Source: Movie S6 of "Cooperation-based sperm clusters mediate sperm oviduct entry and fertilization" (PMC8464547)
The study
The authors image mouse sperm in cleared female tracts after mating, and film live sperm outside the body, to ask how sperm behave on the way to the oviduct. They compare wild-type males with males that have reduced sperm number or lack the gene Tex101.

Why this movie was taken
It is one of a pair showing sperm around cell debris, wild-type in Movie S5 and Tex101 null here. Sperm were freshly released from the uterus 1.5 h after mating; the text describes placing released sperm in viscoelastic medium for swimming analysis. Single greyscale panel, apparently transmitted light, with no fluorescent marker or colour code. No labels, clock or scale bar are visible in the frames supplied; frame interval and scale are not stated.

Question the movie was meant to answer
How do Tex101 null sperm, and their tails, behave around cell debris?

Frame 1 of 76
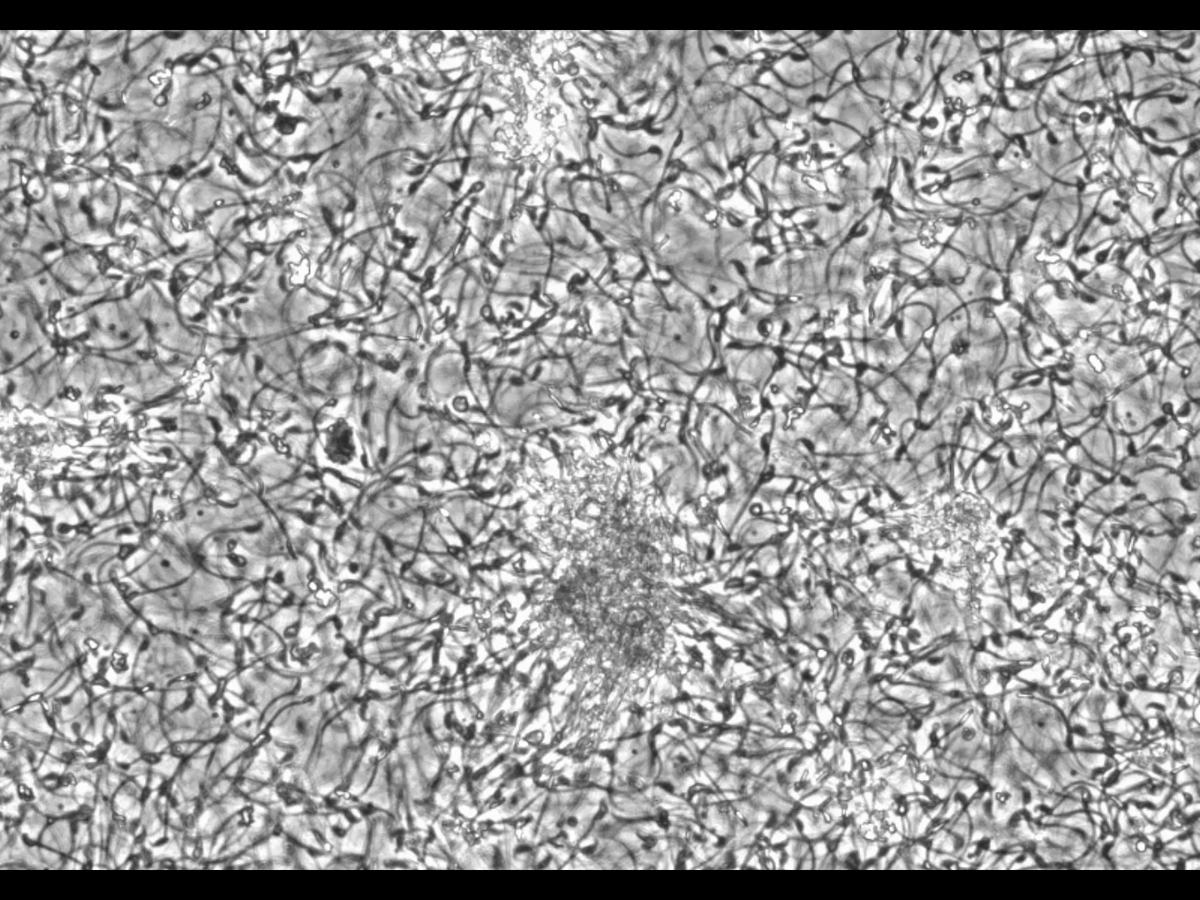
These are mouse sperm, presumably Tex101 null, released from the uterus 1.5 h after mating and crowded together with debris from the tract. Each cell has a compact, hooked head and a long flagellum, in which dynein motors slide the axonemal microtubules past one another to make travelling bends. The mitochondria-packed midpiece and glycolysis along the tail supply the ATP. In viscoelastic fluid, neighbouring tails can also couple mechanically, so sperm may align or beat together. TEX101 is a GPI-anchored germ-cell protein. In other work, its loss disrupts the maturation of sperm-surface ADAM3, and the null sperm, though motile, fail to pass the uterotubal junction. The movie asks whether such sperm still gather at debris and how their tails behave there.

At the start, most sperm lie in many directions, their curved tails crossing in a dense mesh with no common heading. Around the large granular mass near the centre, probably a debris clump with sperm attached, tails and cell bodies instead fan outward in roughly radial bundles, and a smaller mass at the field's edge has similar streaks. Sperm therefore already appear locally organised at debris. Whether they are held by their heads, and whether their tails beat in step, cannot be judged from one still frame.

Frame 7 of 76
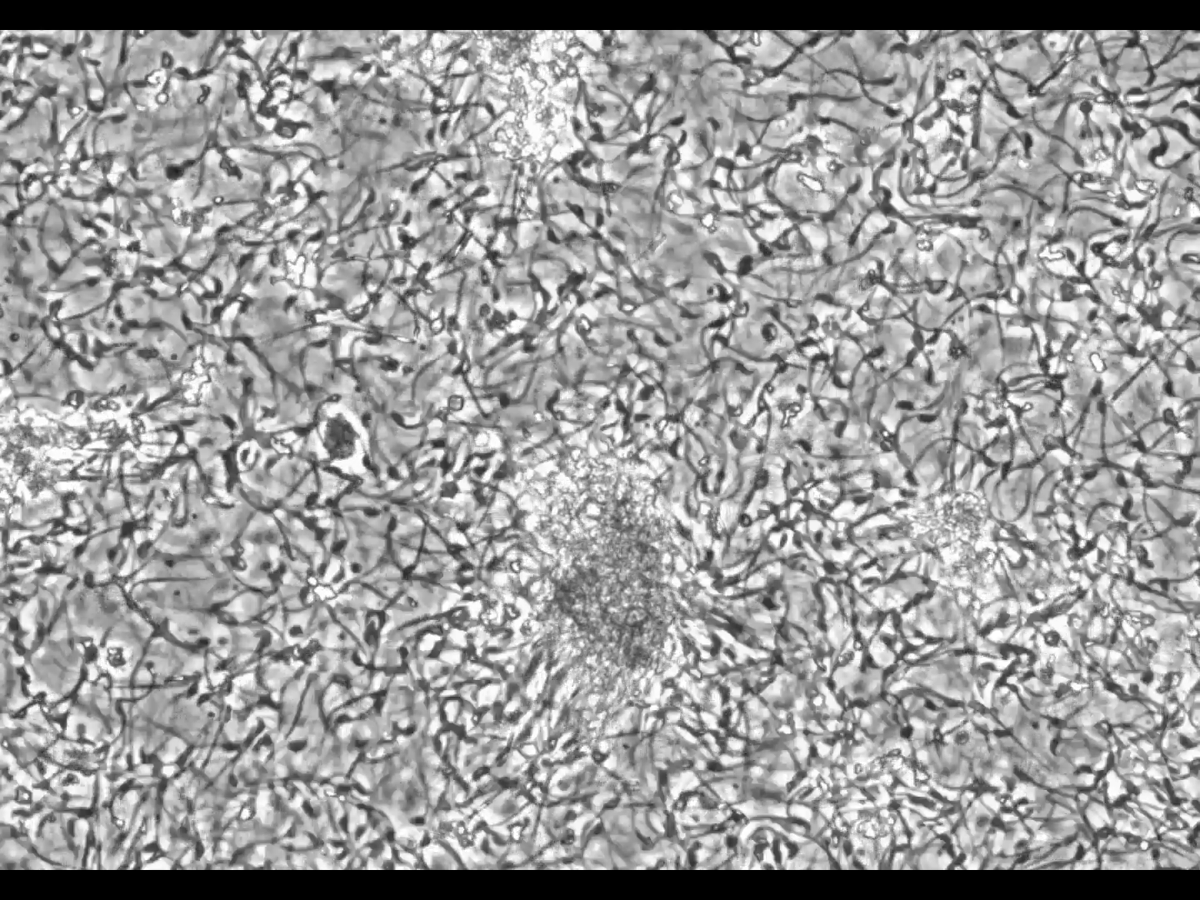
The sperm are alive and beating. Throughout the mesh, flagella take new curves and crossings within a few frames, while the debris masses stay put, so the cells' own dynein-driven bending, rather than fluid drift, is probably moving them. Activity is uneven: just beyond the central clump, a few heads and straight tails hold almost the same place for several frames, perhaps stuck to the glass or weakly motile.

Around the central clump, individual dark streaks shift and re-form from frame to frame, yet the outward fan on its lower flanks persists. A stable pattern built from moving parts suggests that many of these sperm are held at the clump, by adhesion or by pushing into it, while their tails keep beating. Continual exchange of sperm could look the same, because single cells cannot be followed here. Neighbouring tails lie roughly parallel in places, but alignment alone does not show that they beat in phase, and the unknown frame interval prevents estimating beat frequency.

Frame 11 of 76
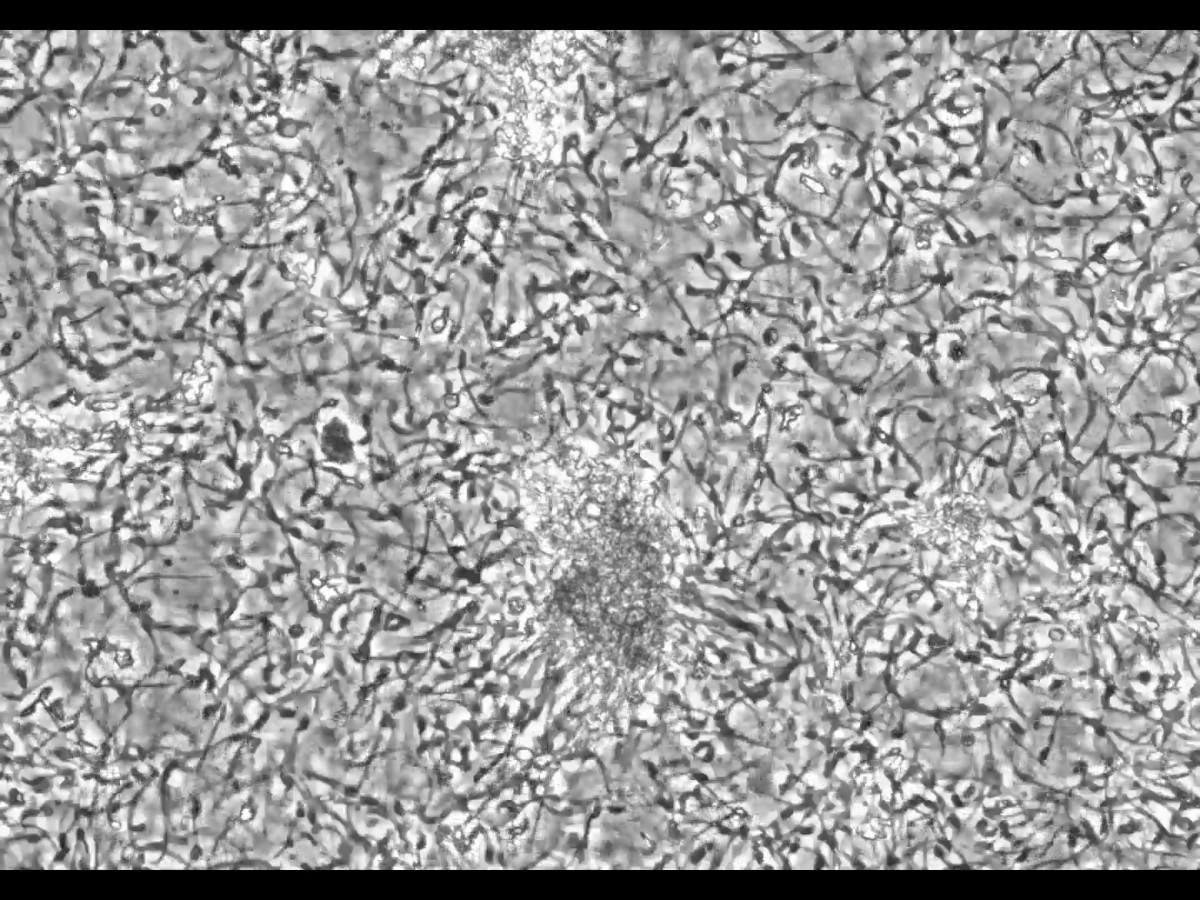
The sperm keep beating without dispersing from the debris or taking up a common heading. In the open mesh left of the central clump, tail curves and crossings are replaced within a few frames, while the small debris fragments and a dark, rounded body, possibly a shed or immune cell, stay in place. At least one fine, straight tail there also persists, so immobile sperm lie among active ones.

Around the central clump, the streaks on the lower flanks change in detail but still point outward, and the mass at the field's edge keeps its roughly parallel bundle. This supports sustained, local ordering by trapping or adhesion, with crowding probably aligning neighbours. No comparable fan surrounds the rounded body, so being an obstacle is apparently not enough; size or surface stickiness may matter.

Change is uneven, with two consecutive frames almost identical. That may reflect repeated video frames, so it should not be read as a pause in beating, and tail synchrony remains unproven.

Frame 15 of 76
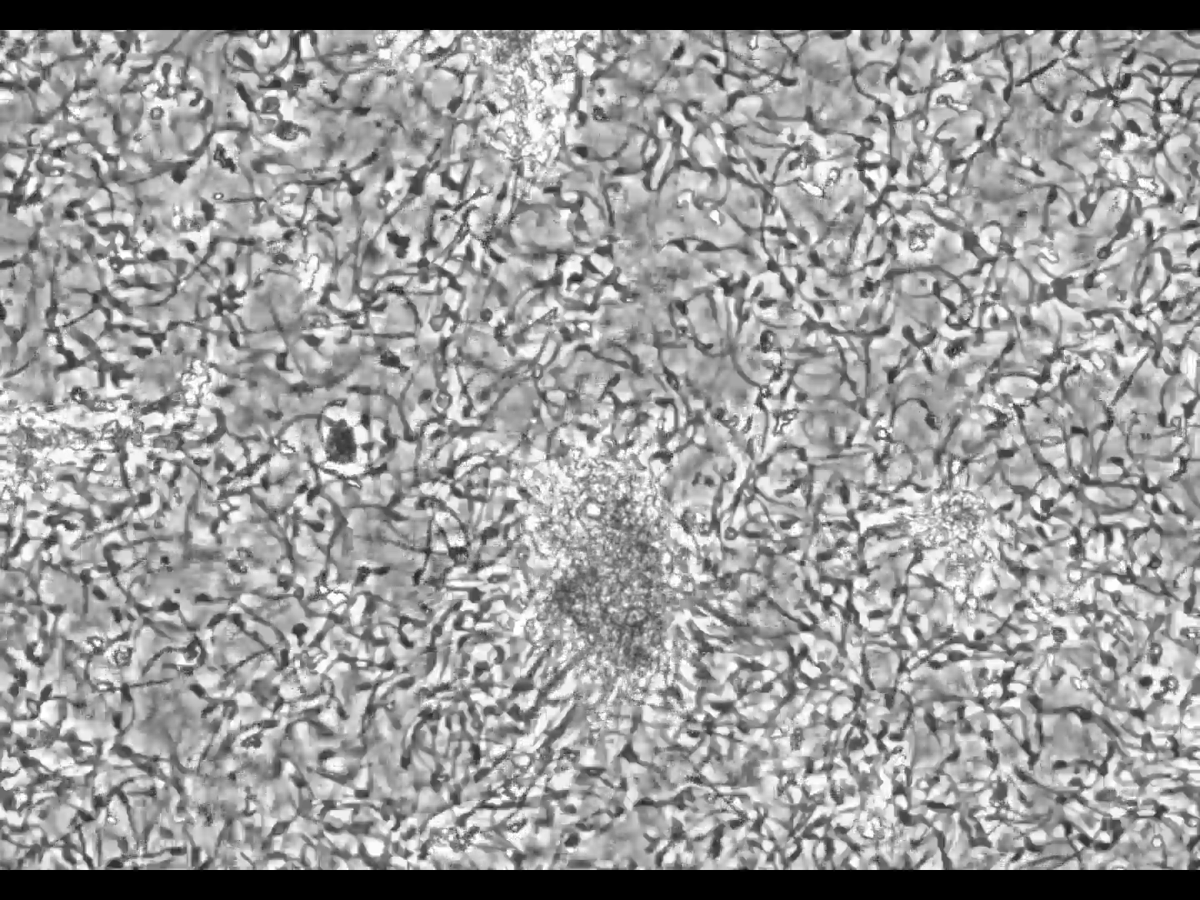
The sperm go on beating without leaving the debris, and the order around the central clump is renewed rather than fixed. On its lower-right flank, several long tails first lie nearly parallel and sweep outward together, then lose that shared curve by the last distinct image, where they are short and varied. The lower-left fan stays about as ordered as before. Crowded or locally trapped tails probably swing into line with neighbours and out again, and one pattern need not mean recruitment of new sperm.

In the open mesh between the clump and the field's edge, almost every tail curve is replaced, while the debris and the rounded body hold their places, so the sperm's own bending still explains the motion better than drift. One curved tail now skirts the rounded body without a fan forming there.

The fine straight tail noted earlier as immobile has disappeared, so that sperm was probably only briefly still or has left focus. The last distinct image follows a longer gap than the others, so the larger change there is not a burst of beating.

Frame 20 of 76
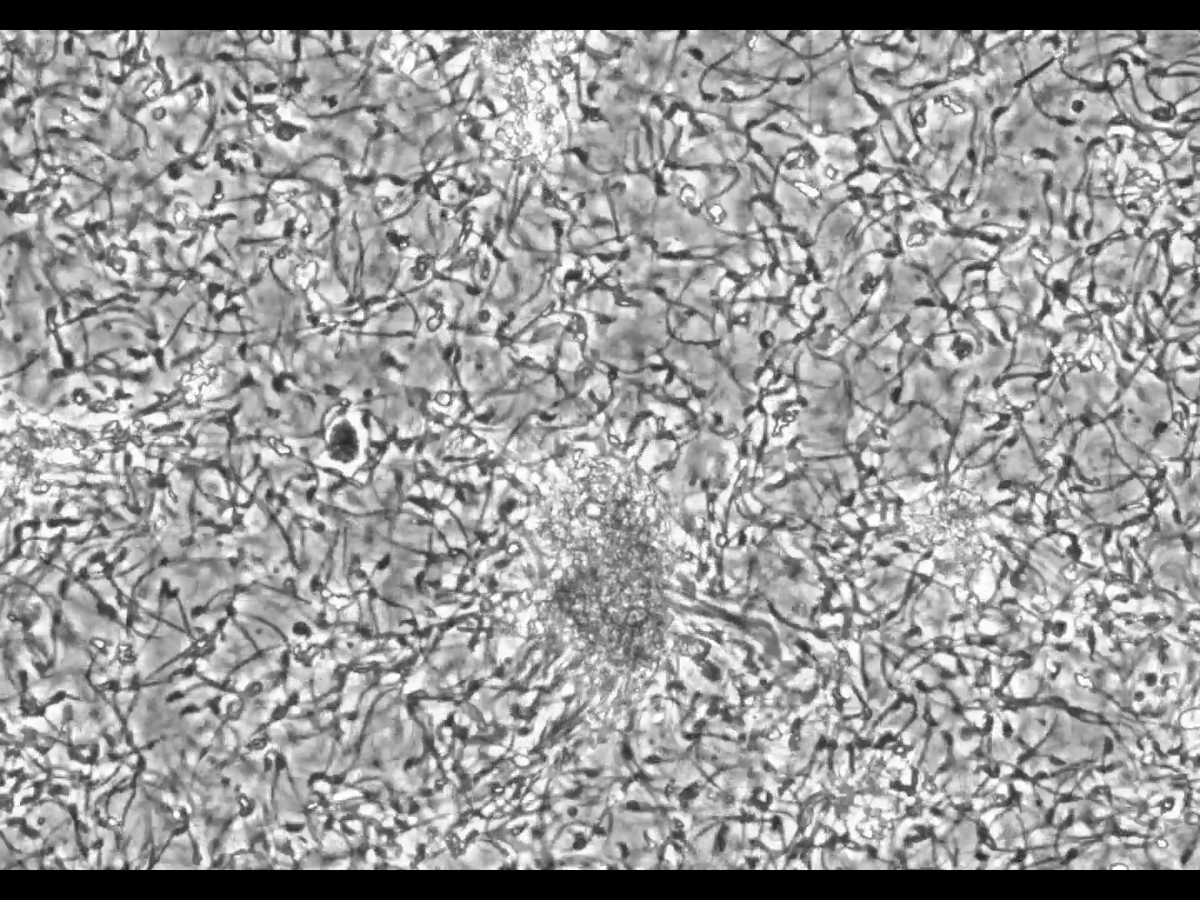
The sperm keep beating, and the order around the central clump is carried by both lower flanks. Below its right side, the tails gather again into a bundle of longer, nearly parallel tails curving outward together, while the lower-left streaks change in detail but still point outward. The clump itself stays put, so bending tails or exchanged sperm, rather than rotation of the debris, probably redraw the pattern. The curved bundle fits tails pressed together by crowding and fluid coupling, but a shared curve does not establish that they beat in phase.

In the open mesh, beside a small stationary fragment below the rounded body, two or three tails come to lie nearly parallel and remain so in the last distinct images. These sperm may be briefly caught by their heads, though a chance crossing is possible. If they are caught, a large clump is not required, which weakens my earlier suggestion about size and leaves surface stickiness more plausible. Elsewhere, tails still cross without a common heading.

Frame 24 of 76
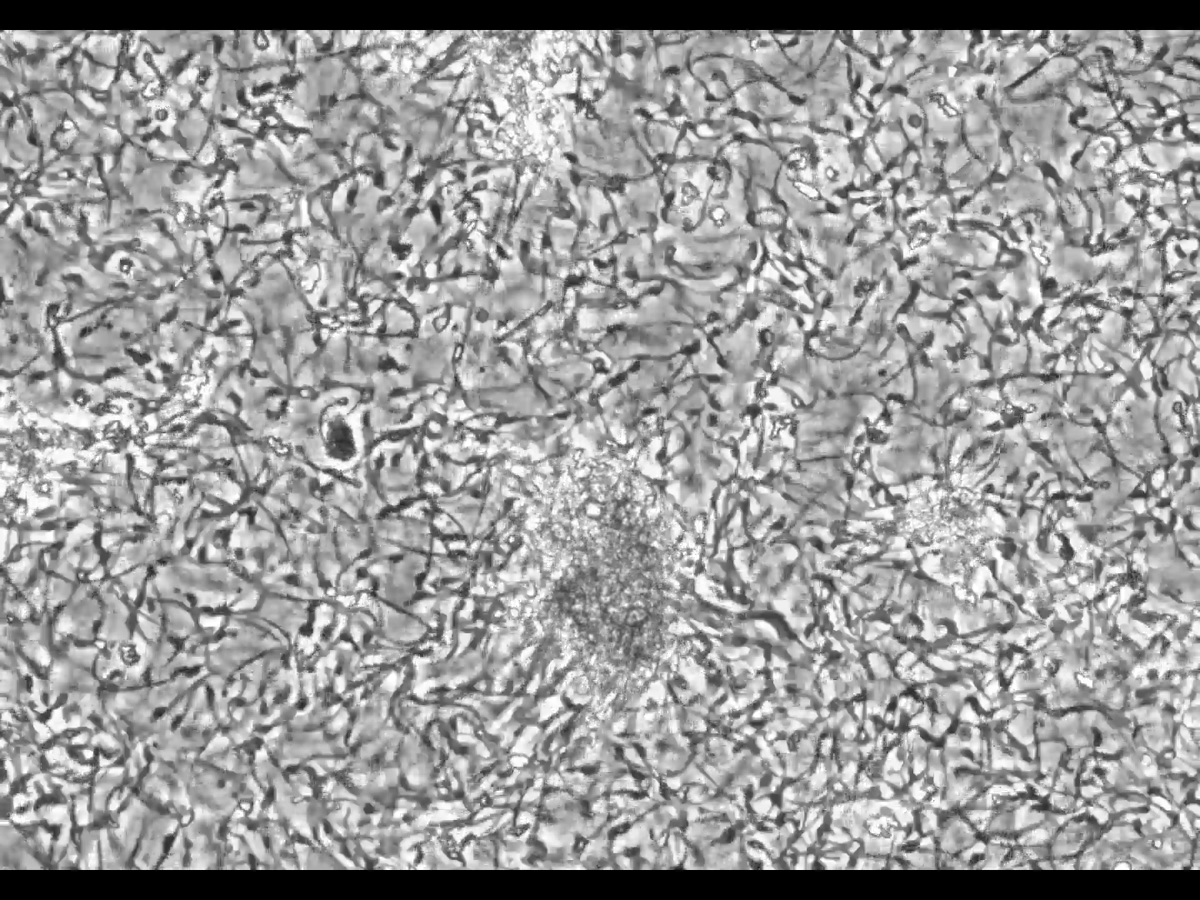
The sperm at the central clump keep their outward order while the right-hand bundle changes its course. Its tails turn more sideways and take a tighter shared curve, whereas the lower-left streaks stay as ordered as before. Retained sperm changing their bends would produce this, although exchange remains possible.

At a second, smaller clump to the right, a few tails spread from the upper side by the end. Around this clump as a whole, though, tails point outward no more than they do around chance points in the open mesh, so it is weak evidence that the debris gathers sperm.

Below and to the right of that clump, one long bundle of closely apposed tails holds its place through every image. It is a long arch at first and bends into a shallow S in the last distinct one. Cells that stay together while their bend changes are probably held or loosely stuck side by side, rather than crossing by chance. Synchronous beating remains unproven.

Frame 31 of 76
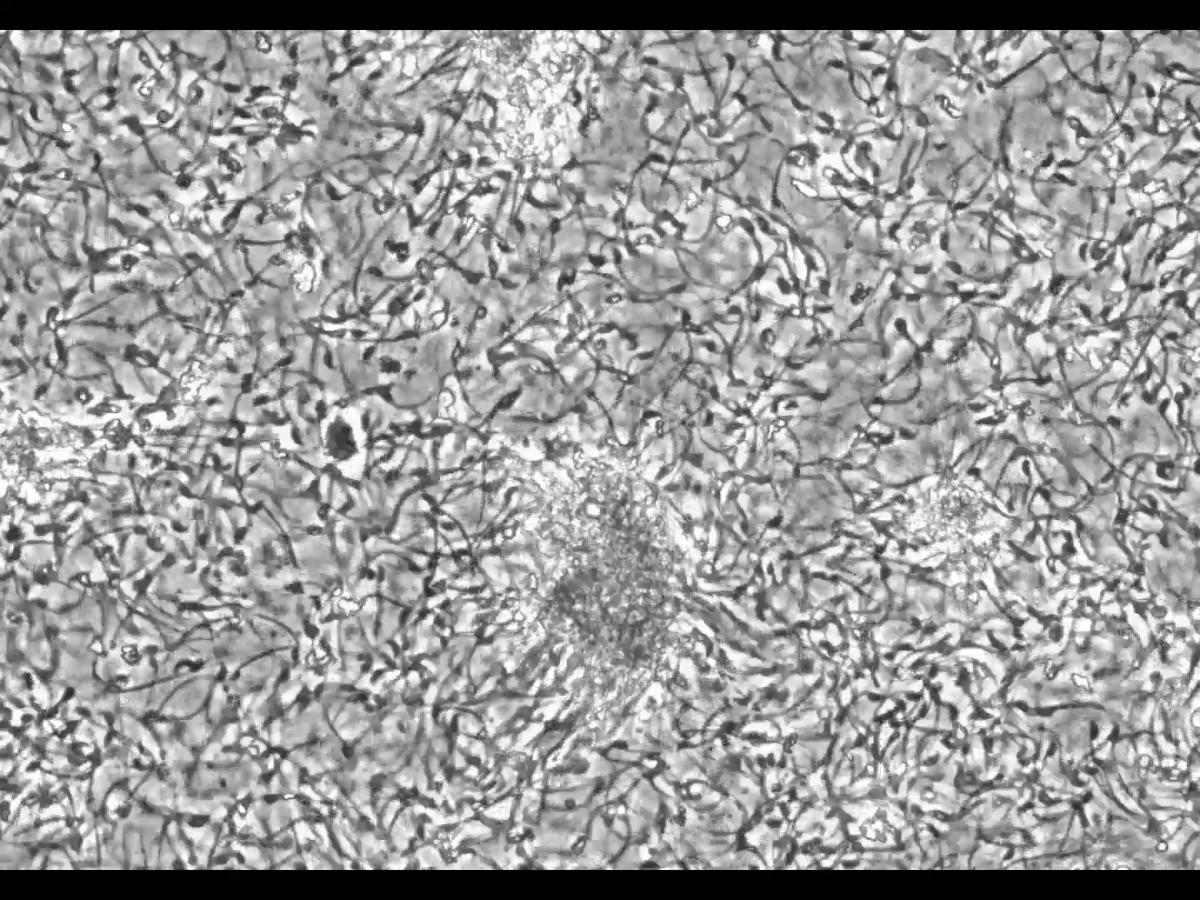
The debris keeps sperm locally ordered while individual arrangements turn over. Around the central clump, both lower flanks now carry fans at once: closely spaced streaks on the lower left, and several short, nearly parallel tails on the lower right where fewer, longer ones curved before. Retained sperm beating against crowded neighbours would produce this, although exchange remains possible.

The smaller clump to the right loses its short upper fan, leaving mainly a curved tail beside it, so its hold is probably weaker or engages fewer cells.

In the open mesh below the rounded body, several tails converge in a star-like cluster for a few images, then separate without an obvious clump at the centre. This favours passing entanglement or crossing over firm adhesion. Above the right-hand clump, one head stays almost in place while its tail points a new way, as expected of a tethered but motile sperm. Phase-locked beating remains unproven.

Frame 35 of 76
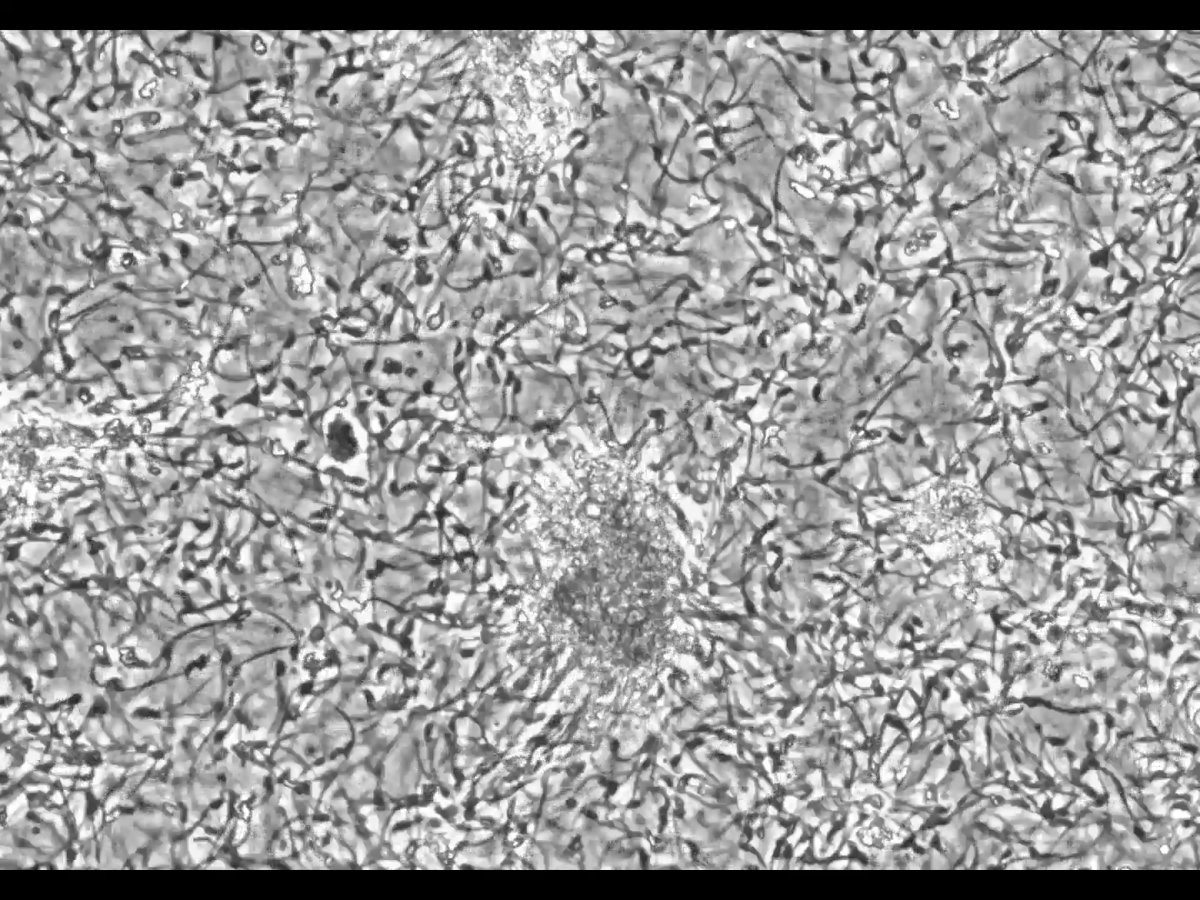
The sperm keep beating around debris that holds its place, and the central clump is more strongly ordered than before. Its lower-left tails now lie almost parallel along the outward direction, about twice as well aligned as at the start, and on the lower right longer tails curve outward together by the end. Retained sperm pressed into line by crowded neighbours would explain this without detachment, but exchange is still possible.

Not all the local order need come from active tails. At the mass on the field's edge, a few fine, straight, parallel tails stay almost unchanged while curved tails beside them take new shapes. Those straight tails probably belong to sperm that are stuck or weakly motile, so this bundle is poorer evidence for coordinated beating than I implied earlier.

In the open mesh below the rounded body, one long, gently curved tail likewise keeps its shape and position while the tails around it are redrawn. Another tail comes to lie in an arc just above it, perhaps guided by contact, though chance could bring them together. Nothing here shows phase-locked beating.

